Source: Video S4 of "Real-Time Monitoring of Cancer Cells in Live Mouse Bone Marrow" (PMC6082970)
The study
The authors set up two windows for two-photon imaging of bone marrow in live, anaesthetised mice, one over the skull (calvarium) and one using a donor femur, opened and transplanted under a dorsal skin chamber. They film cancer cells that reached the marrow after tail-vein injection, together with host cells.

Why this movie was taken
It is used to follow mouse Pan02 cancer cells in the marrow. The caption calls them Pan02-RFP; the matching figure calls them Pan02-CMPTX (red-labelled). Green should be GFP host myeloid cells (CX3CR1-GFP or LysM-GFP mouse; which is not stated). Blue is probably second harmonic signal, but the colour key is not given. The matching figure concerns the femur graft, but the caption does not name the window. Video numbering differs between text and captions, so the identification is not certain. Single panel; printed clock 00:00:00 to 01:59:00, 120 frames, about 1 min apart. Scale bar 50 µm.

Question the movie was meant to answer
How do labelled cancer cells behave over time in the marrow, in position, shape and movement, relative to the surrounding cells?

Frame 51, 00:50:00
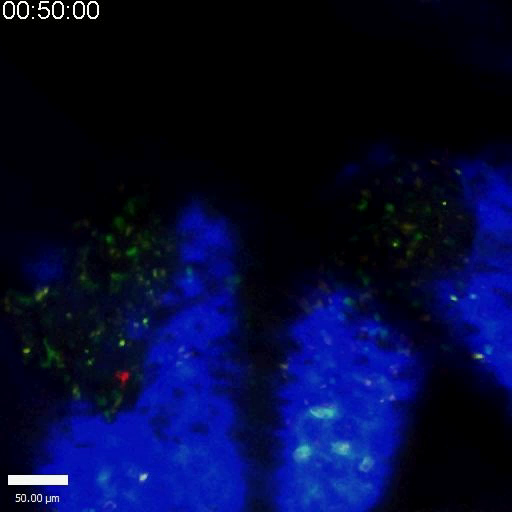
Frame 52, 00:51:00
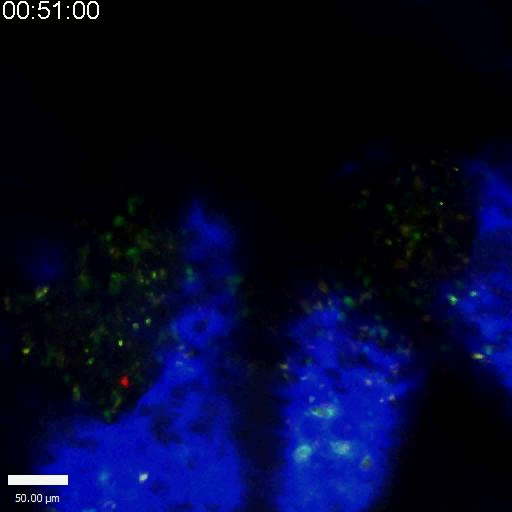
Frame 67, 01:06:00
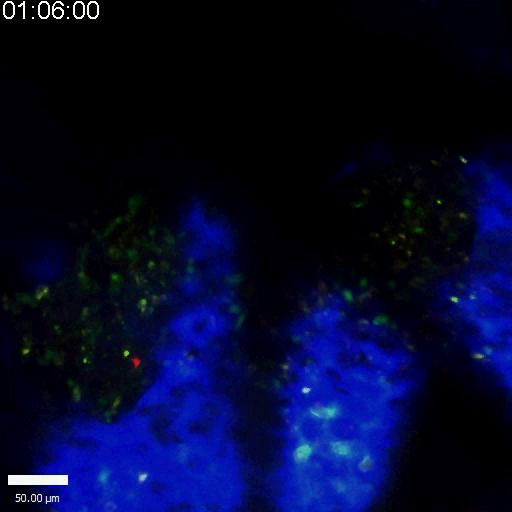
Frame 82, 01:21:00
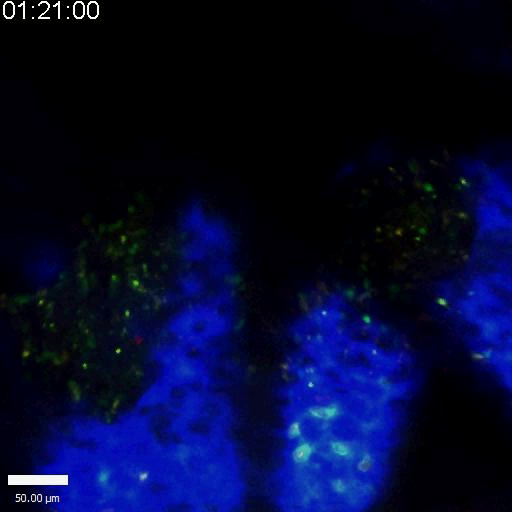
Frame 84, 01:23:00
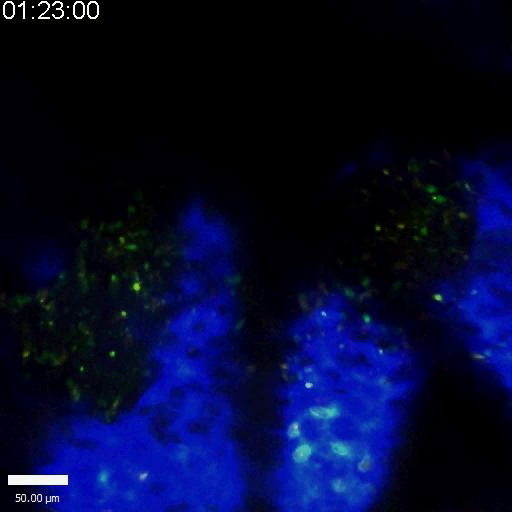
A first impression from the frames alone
A compact, selectively red-labelled cell makes confined stop-and-go excursions with reversals. The cell is about 7-12 µm across and changes between compact, pointed and angular shapes. By the notes it travels about 165 µm for a net shift near 35 µm, at about 4-5 µm/min, while bone cavities stay fixed. Carcinoma cells lodged in marrow are usually expected to be larger and slower, so this looks like leukocyte-type patrolling. It could be an amoeboid Pan02 cell, or a GFP-negative host cell that took up tumour dye. If the dye version of the label was used (CMPTX), counting red cells as tumour cells would be unsafe.

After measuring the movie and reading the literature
The wandering red cell is already plotted
One red-labelled cell in one movie really does wander through a mouse bone marrow pocket at about 4 micrometres a minute, but the authors already show and plot this same cell as a rare "active" cancer cell, and nothing in the movie can tell whether it is a cancer cell or a host white cell carrying the cancer cells' dye.

The question was whether a red-labelled cell in a marrow pocket crawls like a white blood cell, and what that cell is. The test that would settle the second part, a tumour or leukocyte marker on the same cell, does not exist for this movie. Everything below rests on one cell in one recording.

The cell is real. No red is present at the site up to frame 42. A faint spot appears in frame 43, a cell is followed through frame 83, and a dim one can be recovered to about frame 93. From frames 44 to 82 it travels 167 µm for a net shift of 36 µm, at a mean of 4.4 µm/min, matching the first reader's numbers. Bone does not move by more than half a pixel and a fixed green landmark reads 0.43 µm/min, so this is most likely active movement. The cell switches between compact, pointed and forked shapes.

Two words in the description do not survive. "Stop-and-go": the share of slow steps and the longest pause are what a persistent random walk with the same step size would give. "Confined": mean squared displacement rises in proportion to time over 1-12 min. The cell keeps its direction for about a minute, then turns at random.

Is the behaviour unusual? All 11 MCF7-RFP tracks in two other movies are slower, but that is another tumour line. The 70 long green tracks here are slower too, though the tracking favours slow cells. The other red object in this movie does not wander. No second Pan02 recording is supplied, and Video S5 is a close-up of the same event.

The source paper already reports it. Figure 1E shows this cell, Figure 1F plots its path from 43 to 90 min, and the text calls such active Pan02 cells very rare. My track resembles their plot closely.

What remains open is identity. The figure calls the label CMTPX, a chemical dye, and the mouse CX3CR1-GFP. In that mouse neutrophils and most lymphocytes are not green (established knowledge), so a neutrophil that took up dye would be red only. Dye uptake by moving granulocytes in marrow was filmed earlier with infused stem cells. Against that, no uptake is seen, the red appears to fill the cell, and pancreatic cancer cells can move in an amoeboid way in vivo. Size does not settle it. I put a true Pan02 cell at about 45% and a dye-carrying host cell at about 40%.

Verdict: real movement, already plotted by the authors. The residue is a caution: one cell, with inconsistent labelling (caption RFP, figure CMTPX), is thin evidence for active carcinoma cells in marrow.

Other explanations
1. GFP-negative host leukocyte carrying tumour dye (about 40%; untested). For: Fig 1E names the mouse CX3CR1-GFP, in which neutrophils and most lymphocytes should be GFP-negative (established knowledge); CMTPX is a chemical dye; with the related CellTracker Orange, marrow granulocytes were filmed swallowing pieces of dyed cells and one travelled fast (PMC3625565); speed and shape fit. Against: bright, apparently even filling; 0 uptake events seen; the caption's name, Pan02-RFP, would remove free dye though not swallowed protein.
2. Dyed non-carcinoma contaminant of the injected cells (about 5%): no direct evidence.
3. Passive carriage by tissue or blood (under 5%): against it, fixed landmarks and minute-scale random turns.
4. Refocusing or stack artefact (under 5%). Whole-field jumps occur at 37/38, 51/52, 84/85 and 117/118. The cell appears 6 min after the first, persists across the second, and was fading before the third. These steps can affect visibility but not create the track.
5. Linking of different cells: unlikely in frames 44-82, where this is the only red-selective object in the field (frame 73 shows it too); possible across frame 84.

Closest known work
Nearest: PMC6082970 (source, opened): same cell, same track, named as an active Pan02 cell; host-cell identity not tested. Left as new: nothing in the observation; only the step statistics and the untested identity doubt.
PMC3625565 (opened by passages): human mesenchymal stem cells dyed with CMTPX or CellTracker Orange, given intravenously and imaged in calvarial marrow; LysM-GFP granulocytes engulf Orange-dyed debris and one moves fast. The authors state that in their first CMTPX experiment they could not tell intact cells from phagocytes, and then use GFP subtraction to separate them. Same: dye caveat, marrow, two-photon. Differs: stem cells, and phagocytes there were green; in a CX3CR1-GFP mouse such subtraction would miss neutrophils.
PMC6446728 (opened by passages): single leukaemia cells highly motile in marrow. Same: malignant-cell motility in marrow. Differs: blood-lineage cells.
PMC10584351 (opened by passages): pancreatic cancer cells move as amoeboid single cells at tumour edges in vivo. Differs: human line, skin tumour, not marrow.
PMC7336645 (abstract only): motile C1498 leukaemia cells in marrow.

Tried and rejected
Drift or stage movement: rejected. Refocusing as the cause of appearance: rejected, 6 min gap. Stop-and-go: no excess pausing over a persistent random walk. Confinement: no plateau over 1-12 min. Small size as evidence against carcinoma: rejected, MCF7-RFP in S3 measures alike. Double-positive phagocyte: the red cell has almost no green; the overlap in frames 65-66 is a green neighbour meeting it and separating. A second red cell in frames 1-17 shifts about 7-8 px (6-7 µm) while dimming, then stays put, so it is not a second example. Searches for dye-acquiring phagocytes in metastasis models gave nothing closer. Not run: 3D tracking (no stacks supplied), and an unbiased fast GFP-cell tracking.

